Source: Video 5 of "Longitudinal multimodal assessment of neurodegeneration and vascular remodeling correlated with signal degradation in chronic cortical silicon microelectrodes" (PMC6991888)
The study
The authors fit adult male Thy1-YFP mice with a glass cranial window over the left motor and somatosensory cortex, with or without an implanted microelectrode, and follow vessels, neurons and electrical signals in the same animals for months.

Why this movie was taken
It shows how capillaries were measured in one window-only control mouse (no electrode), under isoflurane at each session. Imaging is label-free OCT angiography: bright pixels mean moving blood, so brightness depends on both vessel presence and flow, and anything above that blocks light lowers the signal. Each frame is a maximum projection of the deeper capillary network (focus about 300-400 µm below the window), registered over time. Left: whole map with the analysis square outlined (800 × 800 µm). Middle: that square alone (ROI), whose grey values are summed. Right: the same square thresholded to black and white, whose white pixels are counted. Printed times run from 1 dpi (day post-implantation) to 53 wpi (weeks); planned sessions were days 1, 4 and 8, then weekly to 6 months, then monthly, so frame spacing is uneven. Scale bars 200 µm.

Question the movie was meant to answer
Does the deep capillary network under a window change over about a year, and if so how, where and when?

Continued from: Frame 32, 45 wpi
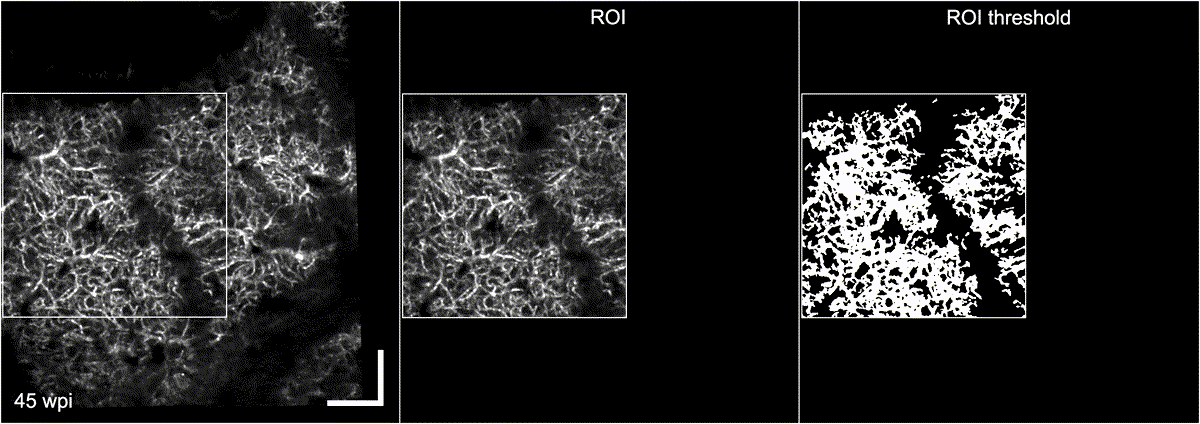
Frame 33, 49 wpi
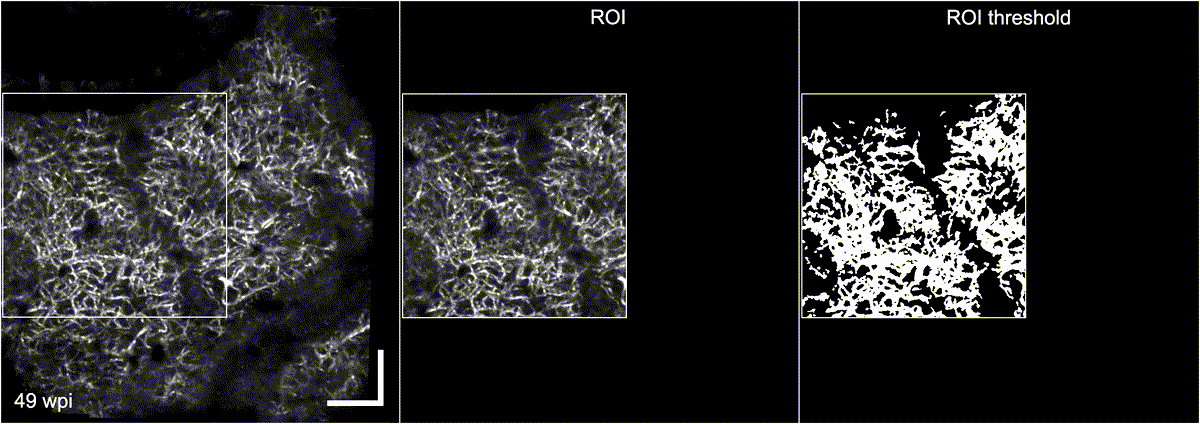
Capillary detection keeps retreating along the square's upper edge, but only on the near side of the main band, where the blank margin deepens from about 50 to 75 µm and the mesh beneath it breaks into separate strands. Continued retreat from the dark window edge fits bone or thickened meninges creeping inward, though slowed or lost flow there is not excluded.

Inside that border, the visible mesh changes more than in any recent month. Across the band, the far-side mesh fills back in, including toward the upper corner, and capillaries now bridge the band's middle. Detected flow also drops in a new patch at the square's lower left, where faint mesh remains, and the left-edge vessel fades while the far end of its arching course brightens. The fine pattern now resembles week 22 slightly more than week 45. That return to an old pattern points to a shifted projected layer rather than a month of regrowth and pruning, so the widening gaps I described at week 45 were probably not lasting loss. Altered flow or light transmission could add to the patch.

The midpoint gap keeps its place, so the underlying architecture still looks largely the same.

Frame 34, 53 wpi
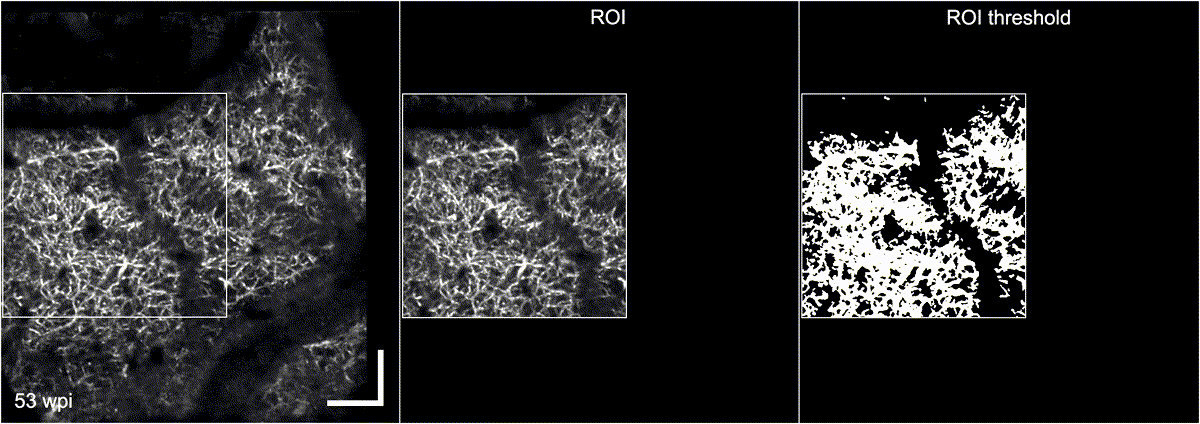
Capillary detection retreats further along the square's upper edge, from about 75 to 130 µm deep, the largest monthly step so far. The loss now reaches across the main band, clipping the far upper corner that had refilled by week 49. The mesh stops abruptly at a smooth border, with well-perfused capillaries right up against it. Such an edge fits bone or thickened meninges advancing and blocking light better than capillaries dropping out one by one, though lost flow beneath remains possible. Faint signal also shows behind the dark strip, so some blood is moving there, in tissue above or below.

Inside that border, capillaries are strongly perfused. The arching vessel is bright again along most of the course it showed in the first week, at week 4 and at week 22, so this branch has lasted the year. The finer mesh also resembles week 22 more than week 45, as at week 49. The lower-left patch largely fills back in, so its drop was transient. The main band runs dark again through its middle and widens lower down, so the capillaries bridging it were not a lasting gain. The midpoint gap persists.

After a year, the interior network keeps its architecture, while sustained change concentrates at the margin. The white-pixel fraction nevertheless rises slightly, from 46% to 48%, with about a sixth of the square blank, because its cutoff follows the square's own brightness. That count therefore tracks neither the masked area nor vessel number faithfully.

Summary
Cortical capillaries form a mesh between diving arterioles and ascending venules, bringing oxygen and glucose to neurons. Because moving blood makes the contrast, stalled flow or an opaque overlying layer can hide an intact capillary.

At 1 dpi the bed was perfused but patchy. During the first week detected flow shifted: it rose in one half of the square, and fell in the other half and in neighbouring cortex, then evened out within days. In the square's sparse half the returning mesh followed its 1 dpi pattern, so swollen meninges or residual blood had probably hidden it, perhaps with stalled flow.

From 2 wpi the interior mesh, a dark band that is probably a pial vessel's shadow, and several round gaps largely kept their places. Individual branches and the finer mesh changed between sessions but returned to earlier patterns, which points to slightly different layers being projected. Meanwhile a dark rim crept in from the window's upper edge: about 200 µm from the square at 2-4 wpi, 150 µm at 8, 85 µm at 25, at its edge by 37-41, and 130 µm inside it at 53 wpi. Bone or thickened meninges growing over the window is the likeliest cause, but not a proven one.

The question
Partly answered. Detected perfusion changes in two ways: a redistribution and recovery in the first week (1 dpi to the second 1 wpi frame), and a marginal retreat that runs from 2 wpi to the end, entering the square at about 37-45 wpi and moving faster late (about 8 µm per week after 25 wpi, half that between 8 and 25). The interior keeps a recognisable layout: the fine mesh at 22 wpi matches 4 wpi better than 21 wpi, and that at 53 wpi matches 22 wpi better than 45 wpi. Widespread lasting loss or growth there is unlikely.

The white-pixel measure would not show much of this. Its cutoff follows the square's brightness, so the count stays at 46-53% all year, even with a sixth of the square blank at 53 wpi. The movie cannot separate capillary loss from stalled flow, depth shifts or blocked light, and pruning of about a tenth of capillaries over 13 months, as reported in other mice (PMC5919759), could pass unseen. This is one animal with no electrode comparison.

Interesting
1. The arching vessel from the left-edge gap is bright along most of its course in both first-week sessions and at 4, 22 and 53 wpi, and short or faint in most others. The finer mesh switches too: weeks 13, 15 and 17 resemble each other, as do 14, 16 and 18. One persisting network sampled at slightly different depths explains both (fairly confident), though flow may add. Full depth stacks, with two-photon line scans of red-cell speed, would separate these.

2. Faint signal appears behind the dark rim at 22 wpi, and as a broader strip at 53 wpi. It may be vessels inside the ingrowing bone or dura rather than cortex: in another window-only mouse of this study, thin vessels cross the opaque zone at the surface (low to moderate confidence; residual projection signal is possible). Shallow OCT structure and angiograms, then lectin-filled vessels and histology, would test this.

3. The dark band's upper part changes width, for example from about 80 to 115 µm between 13 and 14 wpi, when the finer mesh also switched. Part of this is probably projected depth; a pial vessel changing calibre with anaesthetic depth or CO2 is also possible (low confidence). Measuring pial diameter in the same sessions, under controlled isoflurane and CO2 and at fixed focus, would show whether it tracks band width.

